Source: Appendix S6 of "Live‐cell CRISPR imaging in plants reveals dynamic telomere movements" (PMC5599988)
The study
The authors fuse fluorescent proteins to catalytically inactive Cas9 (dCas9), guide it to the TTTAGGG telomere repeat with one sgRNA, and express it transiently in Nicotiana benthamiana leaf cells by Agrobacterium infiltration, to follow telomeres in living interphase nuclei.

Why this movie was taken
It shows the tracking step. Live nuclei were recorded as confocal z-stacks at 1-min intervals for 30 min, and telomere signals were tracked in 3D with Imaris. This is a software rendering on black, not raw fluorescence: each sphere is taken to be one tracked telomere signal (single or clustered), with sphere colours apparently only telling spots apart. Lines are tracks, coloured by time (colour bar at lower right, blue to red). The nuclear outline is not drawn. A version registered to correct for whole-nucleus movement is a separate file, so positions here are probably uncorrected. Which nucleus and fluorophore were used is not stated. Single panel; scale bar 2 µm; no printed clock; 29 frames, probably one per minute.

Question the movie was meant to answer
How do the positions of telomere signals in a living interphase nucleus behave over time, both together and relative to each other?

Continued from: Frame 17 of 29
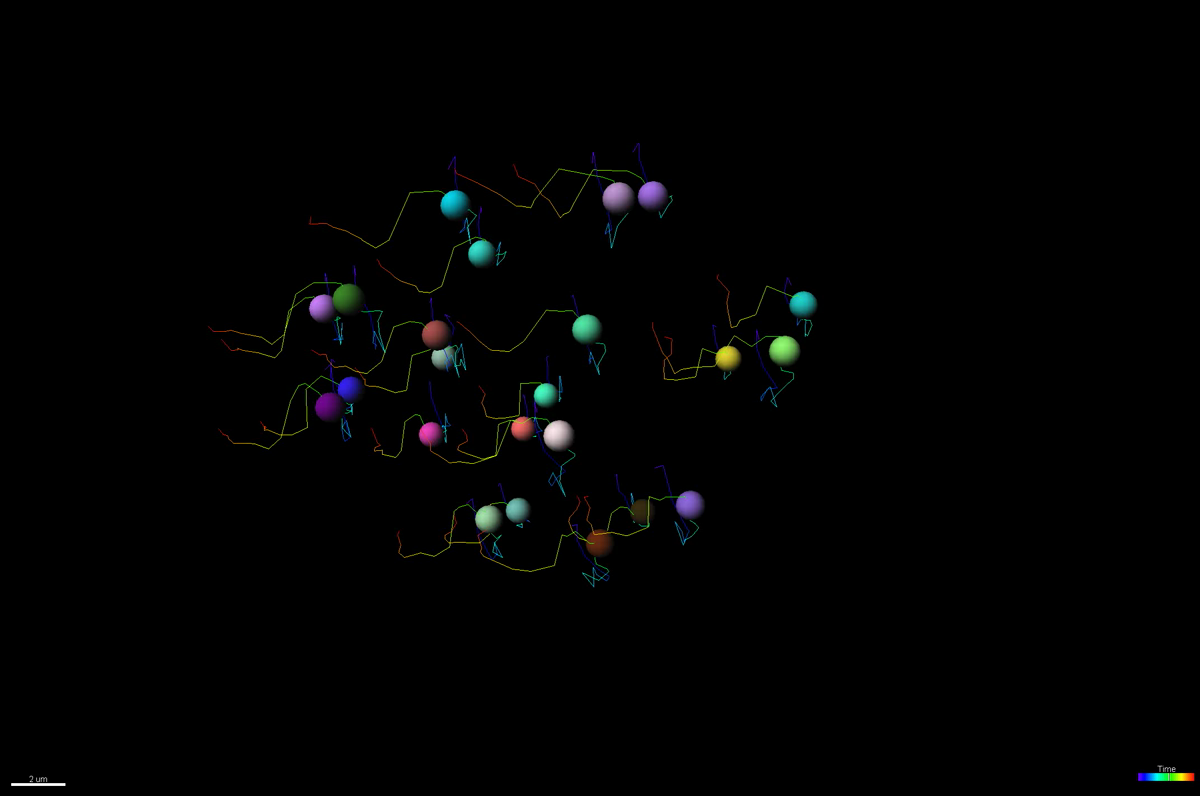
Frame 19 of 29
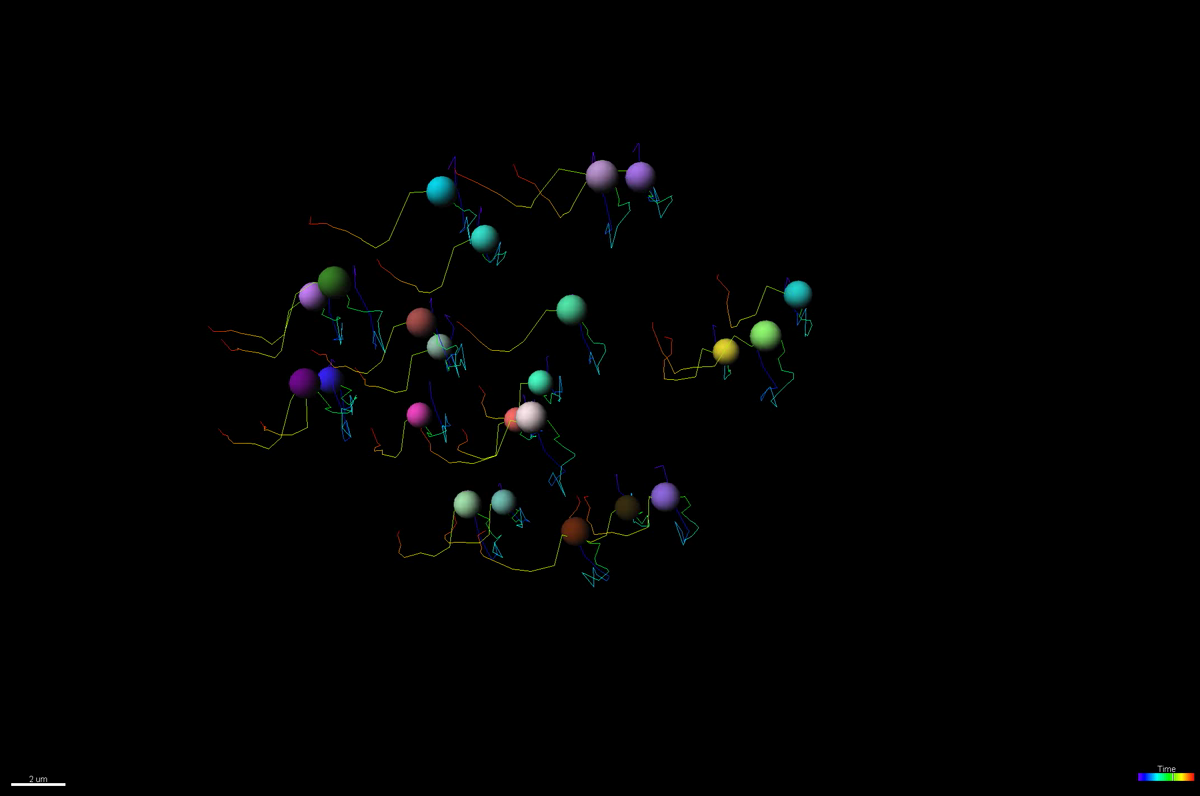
The nucleus keeps moving back toward its starting position and is also rolling again, now mainly to one side. All 23 telomeres continue the retreat over about two minutes. In most of them it is stronger in the first minute, and the sideways component often grows in the second.

Telomeres drawn as larger spheres generally travel about 0.75–1.25 µm, against roughly 0.3–0.6 µm for many smaller ones. If size reflects depth, near chromatin is sweeping over deeper chromatin, which translation or stage drift alone would not produce. A central pair shows this: its front member moves about 1.2 µm and its neighbour about 0.45, closing the gap from 1.35 to 0.6 µm. That pair therefore does not move as a unit, as I suggested at frame 17, and its overlap is not evidence of clustering.

The leading end of the retreat now outpaces the trailing end, so the array regains about 0.3 of the 0.5 µm it lost, as a reversible tilt or elastic compression would predict. Local chromatin movement could add to the differences.

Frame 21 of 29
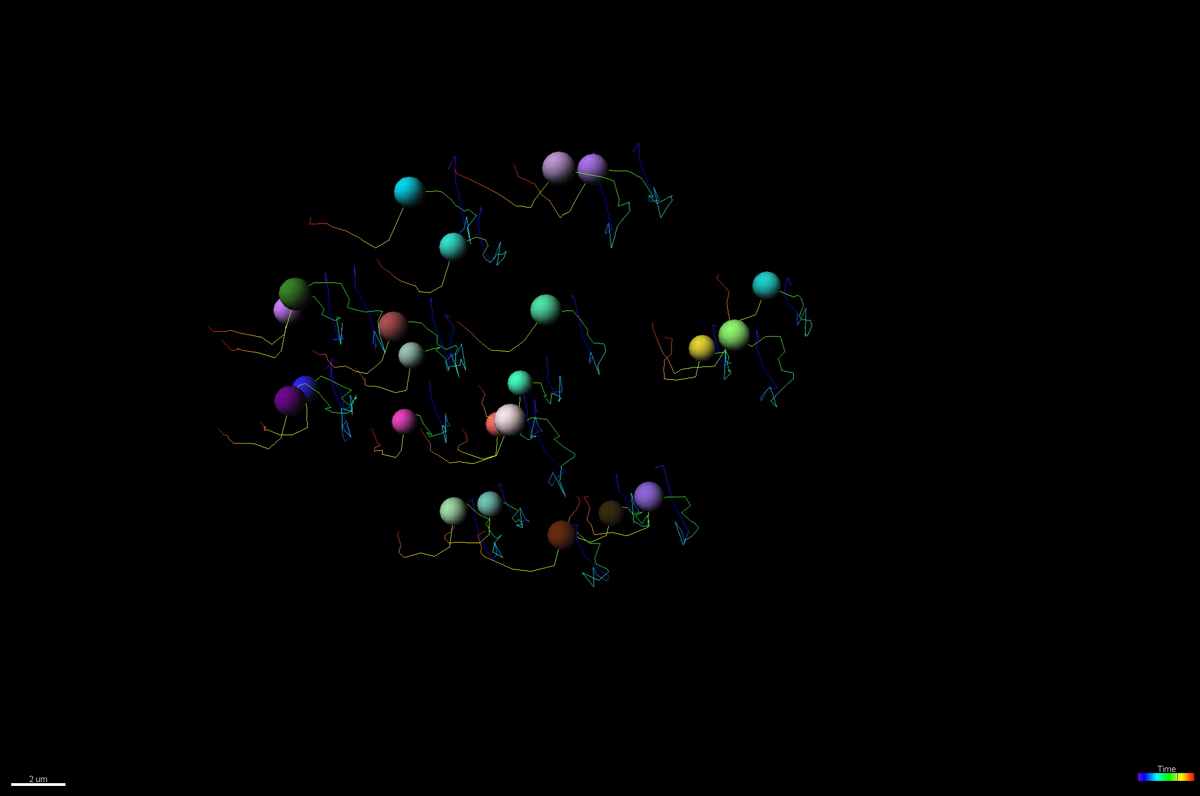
The nucleus stops retreating, and its sideways drift strengthens and becomes the main movement, now with a turn in the viewing plane. In the first minute the telomeres mostly shift sideways by up to about 0.8 µm. In the second, those at one margin sweep about 0.8–1.2 µm, while those at the opposite margin move only about 0.2–0.4. At the two remaining ends, telomeres move in opposite crosswise directions. Both gradients fit a counterclockwise turn of roughly 3° in that minute. Stage drift alone cannot produce this. Rotation of the whole tissue is also unlikely, because the cell edge keeps its place and slope in the raw recording of the same nucleus. Uneven cytoskeletal or streaming forces probably turned it.

Position in the nucleus now predicts step length better than sphere size, but some depth roll persists. Two close pairs at one end narrow by about 0.2 µm, and the line joining one swings by about 30° over the two minutes, far more than the in-plane turn explains; local chromatin movement could contribute. The overlapping central pair keeps its spacing, and all 23 signals persist.

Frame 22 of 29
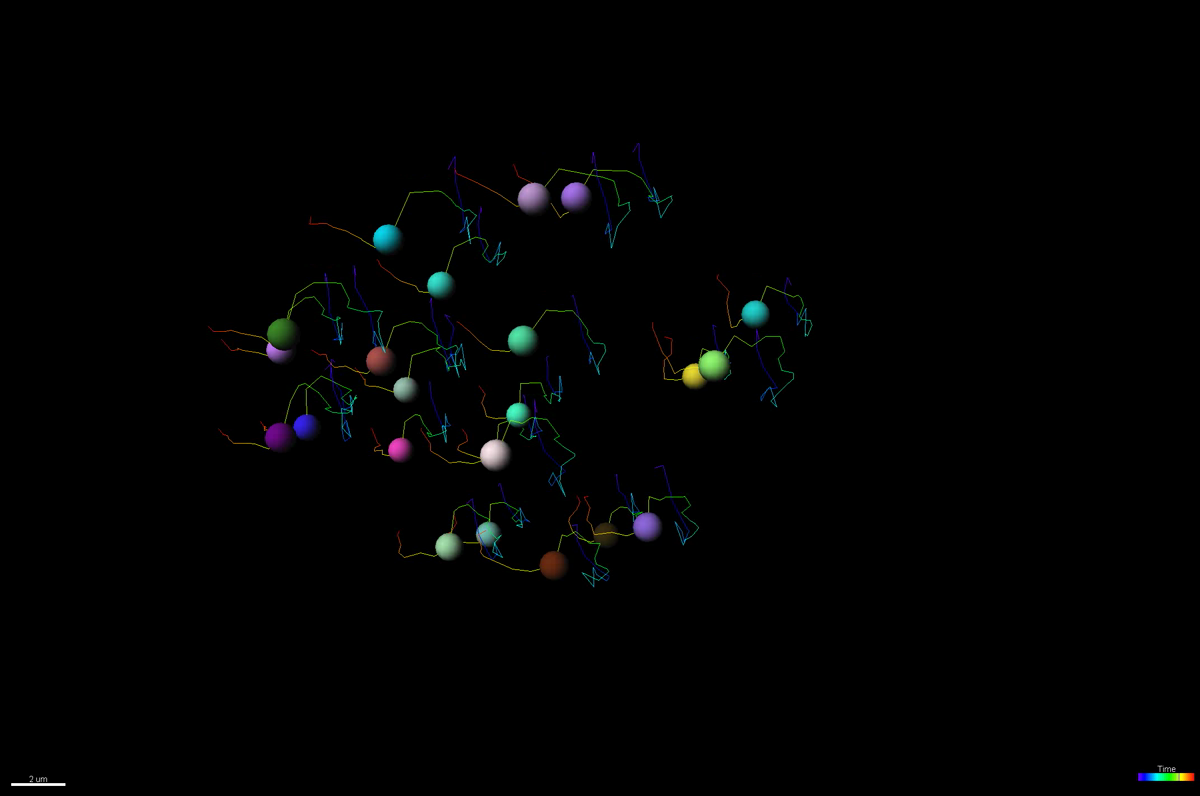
The nucleus lurches back along its original drift direction while continuing its in-plane turn. All 22 visible telomeres advance by about 0.8–1.9 µm in roughly a minute, the largest shared step so far. The sideways drift does not stop: its mean is still about 0.4 µm, so the lurch is added to it. A shared step this abrupt points to a sudden pull or streaming surge on the nucleus rather than tethered chromatin diffusion. A jolt of the sample is unlikely, because in the raw recording of the same nucleus its outline jumps by about 1.25 µm and the cell edge does not follow.

Telomeres at the margin that swept farthest last time again lead, and the same crosswise gradient fits another 2° or so of counterclockwise rotation. Depth roll probably adds to it: several larger spheres also slip sideways by 0.5–0.9 µm, against under 0.4 µm for most smaller ones. In the outlying group, two neighbours therefore close from about 1.3 to 0.8 µm, while a central pair opens from 1.4 to 1.75.

One telomere of the overlapping central pair is now hidden behind its partner. Their tracks separate later, so occlusion explains this better than fusion.

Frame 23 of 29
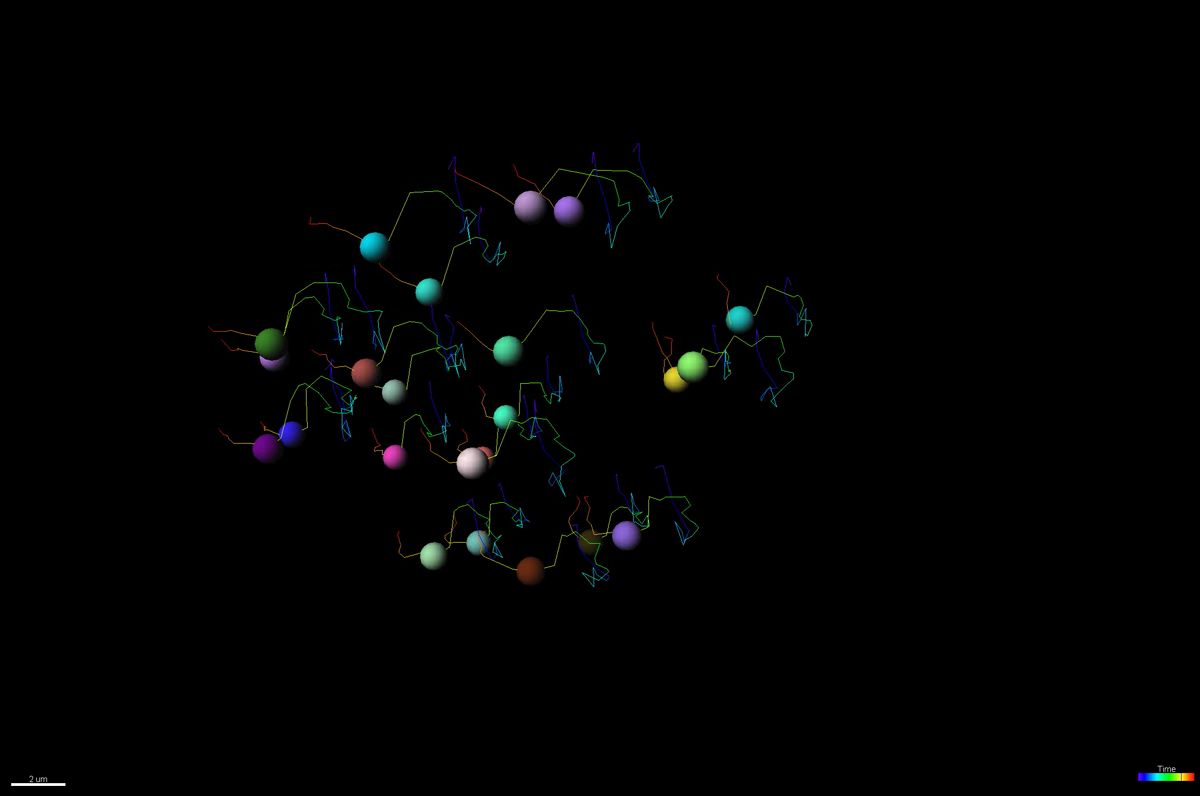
The nucleus continues its sideways drift while the last surge along the original path dies away. All the telomeres move the same general way by about 0.3–0.9 µm in roughly a minute, mostly less than in the lurch. Such slowing after a surge suits intermittent cytoskeletal or streaming forces.

The earlier in-plane turn no longer accounts for the spread. The margin that led the last two steps now lags, at about 0.35–0.6 µm against 0.5–0.9 at the opposite margin, which would imply a clockwise turn. The crosswise steps still imply a slight counterclockwise one. This contradiction points instead to tilt in depth or mild nuclear shear.

The hidden telomere re-emerges beside its partner, restoring 23 signals and confirming occlusion rather than fusion. That partner moves about 0.9 µm while a nearby telomere moves 0.5, widening their gap from about 1.75 to 2.1 µm, probably through continued depth roll, though local chromatin movement could contribute.

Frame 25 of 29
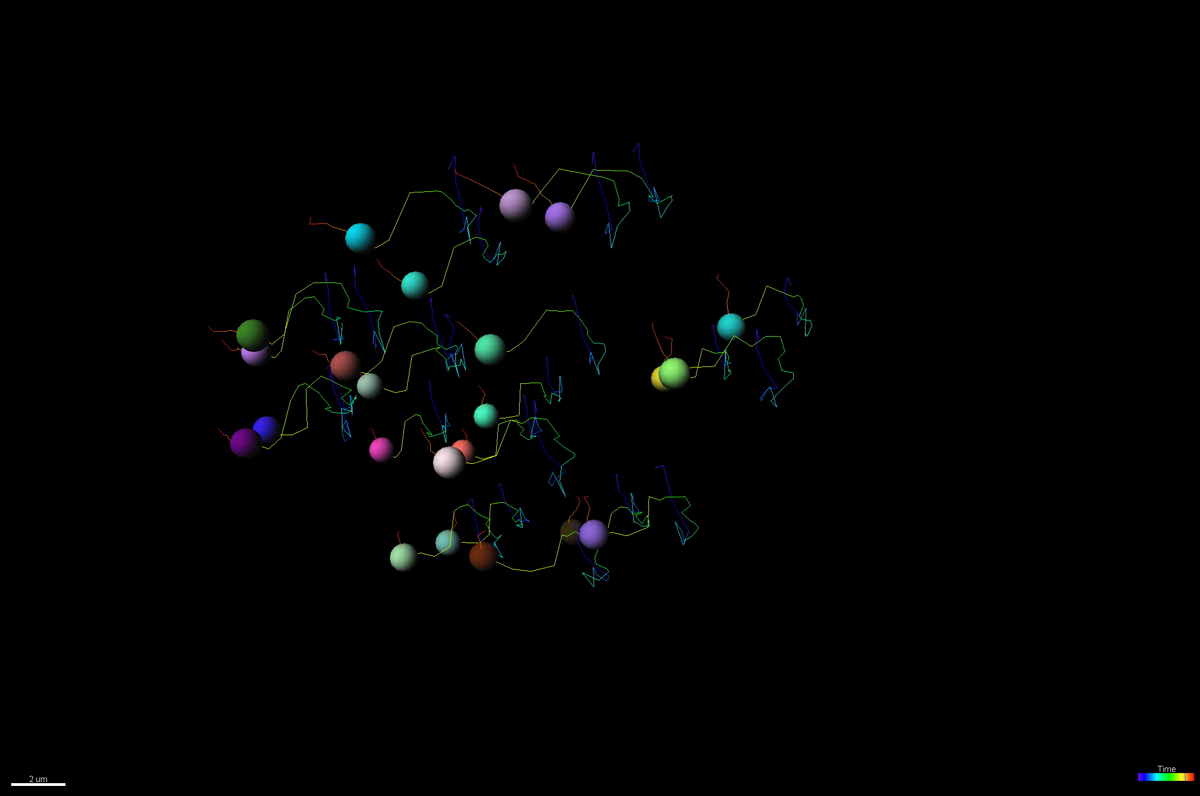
The nucleus keeps drifting sideways but now turns clockwise in the viewing plane, undoing part of its earlier counterclockwise turn. All 23 telomeres share the drift over about two minutes. Those at the margin nearest the outward end of the original drift move about 0.8–1.8 µm, against 0.4–0.65 at the opposite margin, and the two remaining ends again shift crosswise in opposite directions. Unlike at frame 23, both gradients imply the same turn, roughly 1.5–3.5°. It shows most in the second minute, when the slower margin almost stops while the faster one continues. In the raw recording of the same nucleus the cell edge does not turn and a cytoplasmic speck stays in place, so the drift and turn belong to the nucleus; uneven cytoskeletal or streaming forces probably drive them.

One telomere at the fast margin exceeds this pattern: it moves about 1.8 µm, speeding up in the second minute, while neighbours cover 0.8–1.25. Its gap to one narrows from about 2.1 to 1.4 µm. A different depth, local chromatin movement or tracking error could explain this. Two other pairs also close in projection, without evidence of fusion.

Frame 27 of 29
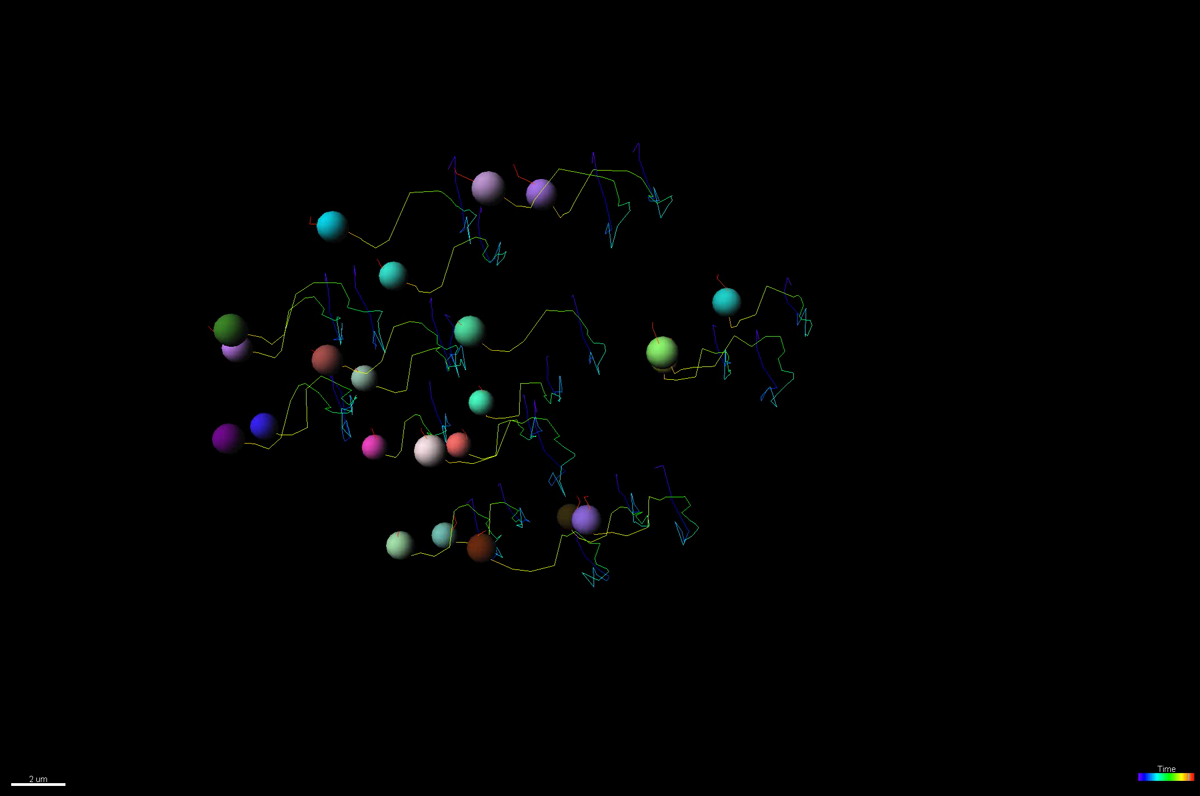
The nucleus reverses its in-plane turn while rolling in depth and drifting sideways. All the visible telomeres also retreat slightly toward the start of the original path. The margin nearest that start now moves about 0.9–1.2 µm in roughly two minutes, against 0.3–0.6 at the opposite margin, and the retreat is strong in the outlying group. Both gradients fit a counterclockwise turn of about 2.5–3.5°, so the clockwise turn was not lasting. Such rocking suits fluctuating cytoskeletal or streaming torque; the cell edge in the raw recording of the same nucleus does not rock with it.

Several larger spheres slip sideways by 0.6–0.8 µm while smaller neighbours move 0.15–0.4. Three such pairs widen by about 0.3–0.45 µm, as depth roll predicts. In the outlying group, one telomere is almost hidden behind another, probably by occlusion.

The telomere that outran its neighbours at frame 25 now moves with them and keeps its new 1.4 µm spacing, leaving local displacement or a tracking error possible.

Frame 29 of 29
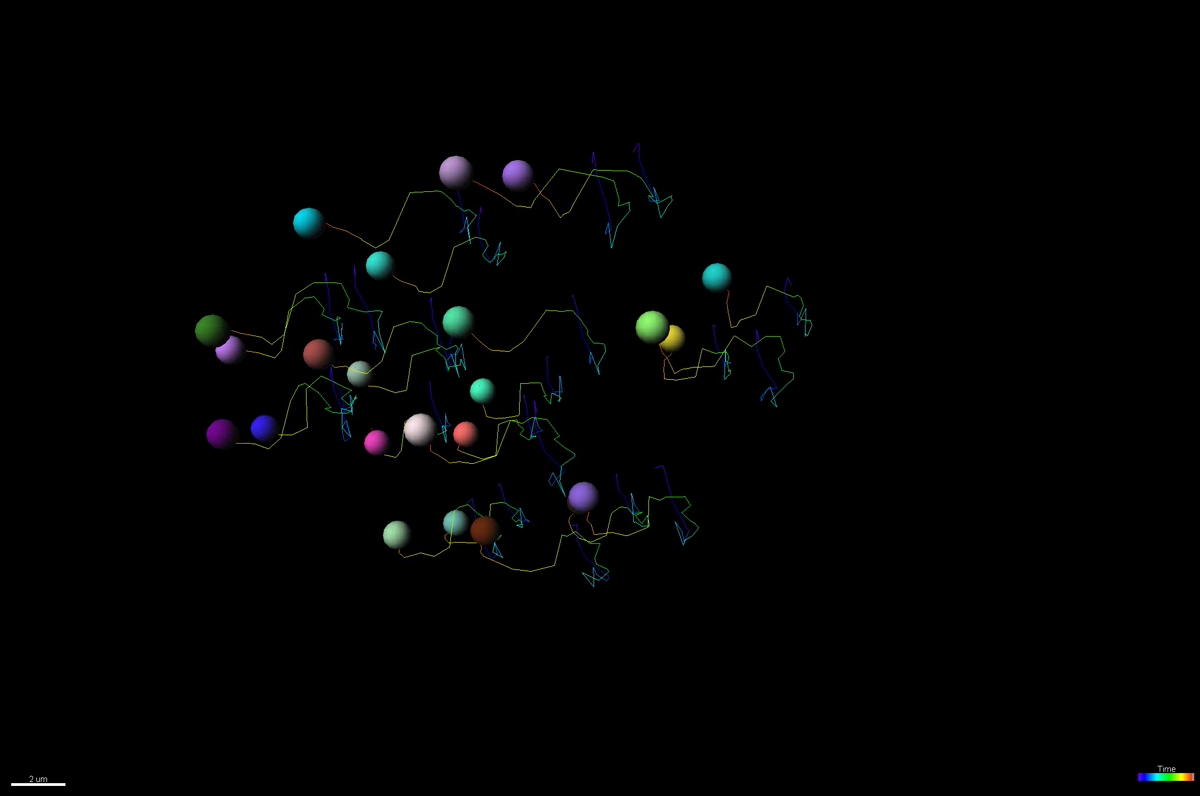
The nucleus keeps turning counterclockwise and rolling in depth, so the movie ends with it still in motion. Over about two minutes, the outlying group retreats by about 0.9–1.0 µm, while the opposite margin barely retreats. The side margins also shift crosswise differently, consistent with about 3–4° more rotation.

Depth roll probably explains the finer differences. In one central pair the larger sphere moves about 0.8 µm and its neighbour 0.5 in a diverging direction, widening their gap from 1.1 to 1.7 µm. The telomere hidden in the outlying group emerges about 0.8 µm from its partner, confirming occlusion, while another slips almost completely behind a neighbour. No fusion or splitting is evident.

Overall, shared nuclear motion dominates these uncorrected tracks, as predicted at the start. The array ends about 1.4 µm longer in projection, and in the raw recording the nuclear outline also lengthens by about 1 µm, so tilt or deformation of the nucleus has altered the apparent layout. The spheres are drawn about 8% larger than at the start, so approach to the viewer may add to the lengthening. Independent telomere motion remains unresolved without registration.

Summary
DCas9 fluorescent proteins gather on TTTAGGG repeats, marking chromosome ends that travel with their nucleus. The nucleus, presumably pushed by actin–myosin or streaming, carried all 23 tracked signals together. Assuming one frame per minute, it advanced along one path during 1–4 min (frames 2–5), paused and rebounded by 8 min (frame 9), and advanced again at 9 min (frame 10). It then retreated, mainly during 10–12 and 14–18 min (frames 11–13, 15–19), while apparently rolling in depth. Sideways drift began weakly around 14 min (frame 15), slipped back once at frame 17, and became the main movement from 19–20 min (frames 20–21); a lurch along the first path was added at 21 min (frame 22). In-plane turning rocked counterclockwise, clockwise, then counterclockwise through 28 min (frame 29).

Net displacement was about 1.7–5.7 µm. The opposed margins' displacements fit roughly 8–10° of net counterclockwise rotation added to the drift. Telomeres drawn as larger spheres often outran neighbours, and in the main overlapping pairs the larger sphere is in front, consistent with roll if size reflects depth. Signals hidden by neighbours later reappeared, except those still hidden at the end, and no fusion or splitting was evident. In the paper's raw recording of the same nucleus, the nuclear outline moves with the telomeres while the cell edge stays within about 0.5 µm, so sample drift is not the main cause.

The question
Partly. Collective behaviour is clear: telomere signals travel, reverse and turn together, so shared motion dominates (frames 3–5, 10, 22 and 29). Their projected relative positions also change. One central pair opens from about 0.7 to 2.5 µm by frame 10, then closes to about 1.5 by frame 12, and by frame 29 its members have swapped sides. Reversible roll probably explains much of this, because the telomere drawn larger usually moves farther. The movie does not establish independent chromatin movement, since depth, nuclear deformation and localization error remain mixed together. The registered 3D coordinates are needed. In other work with this method, distances between telomeres changed by about 1–4 µm [PMC7468473], so some independent movement would not be surprising. One nucleus also cannot show what is typical.

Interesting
First, the nucleus rocks as well as drifts while the cell edge stays still, suggesting fluctuating torque from the cytoskeleton or streaming. I am confident that the nucleus itself moves, but not of the cause. In Arabidopsis, myosin XI-I binds nuclear-envelope proteins to drive nuclear migration [PMC13680970], which makes a motor-driven pull plausible. Fit rigid-body motion to the 3D tracks and compare latrunculin-treated cells.

Second, 23 signals persist for 28 minutes without evident fusion or splitting, although an unreplicated nucleus should have 76 telomeres. Tracking accounts for a little of the gap: at least two bright spots in the raw recording carry no sphere. Labelling is also incomplete, since directly fused dCas9 usually shows about 27–28 signals, and brighter aptamer-based labels up to 48 [PMC7468473]. Stable clusters remain possible, but confidence in them is low. Compare raw spot intensities with telomere FISH and super-resolution counts, accounting for ploidy.

Third, one telomere outran its neighbours at frame 25, and its gap to one closed from about 2.6 µm at frame 22 to 1.1 at frame 29. Local chromatin movement is possible. However, another telomere drawn large at the same end moved almost as far over that interval (about 2.6 against 2.9 µm), which favours roll. Confidence in local movement is low. Test whether its residual after rigid 3D registration exceeds the error measured in fixed nuclei.

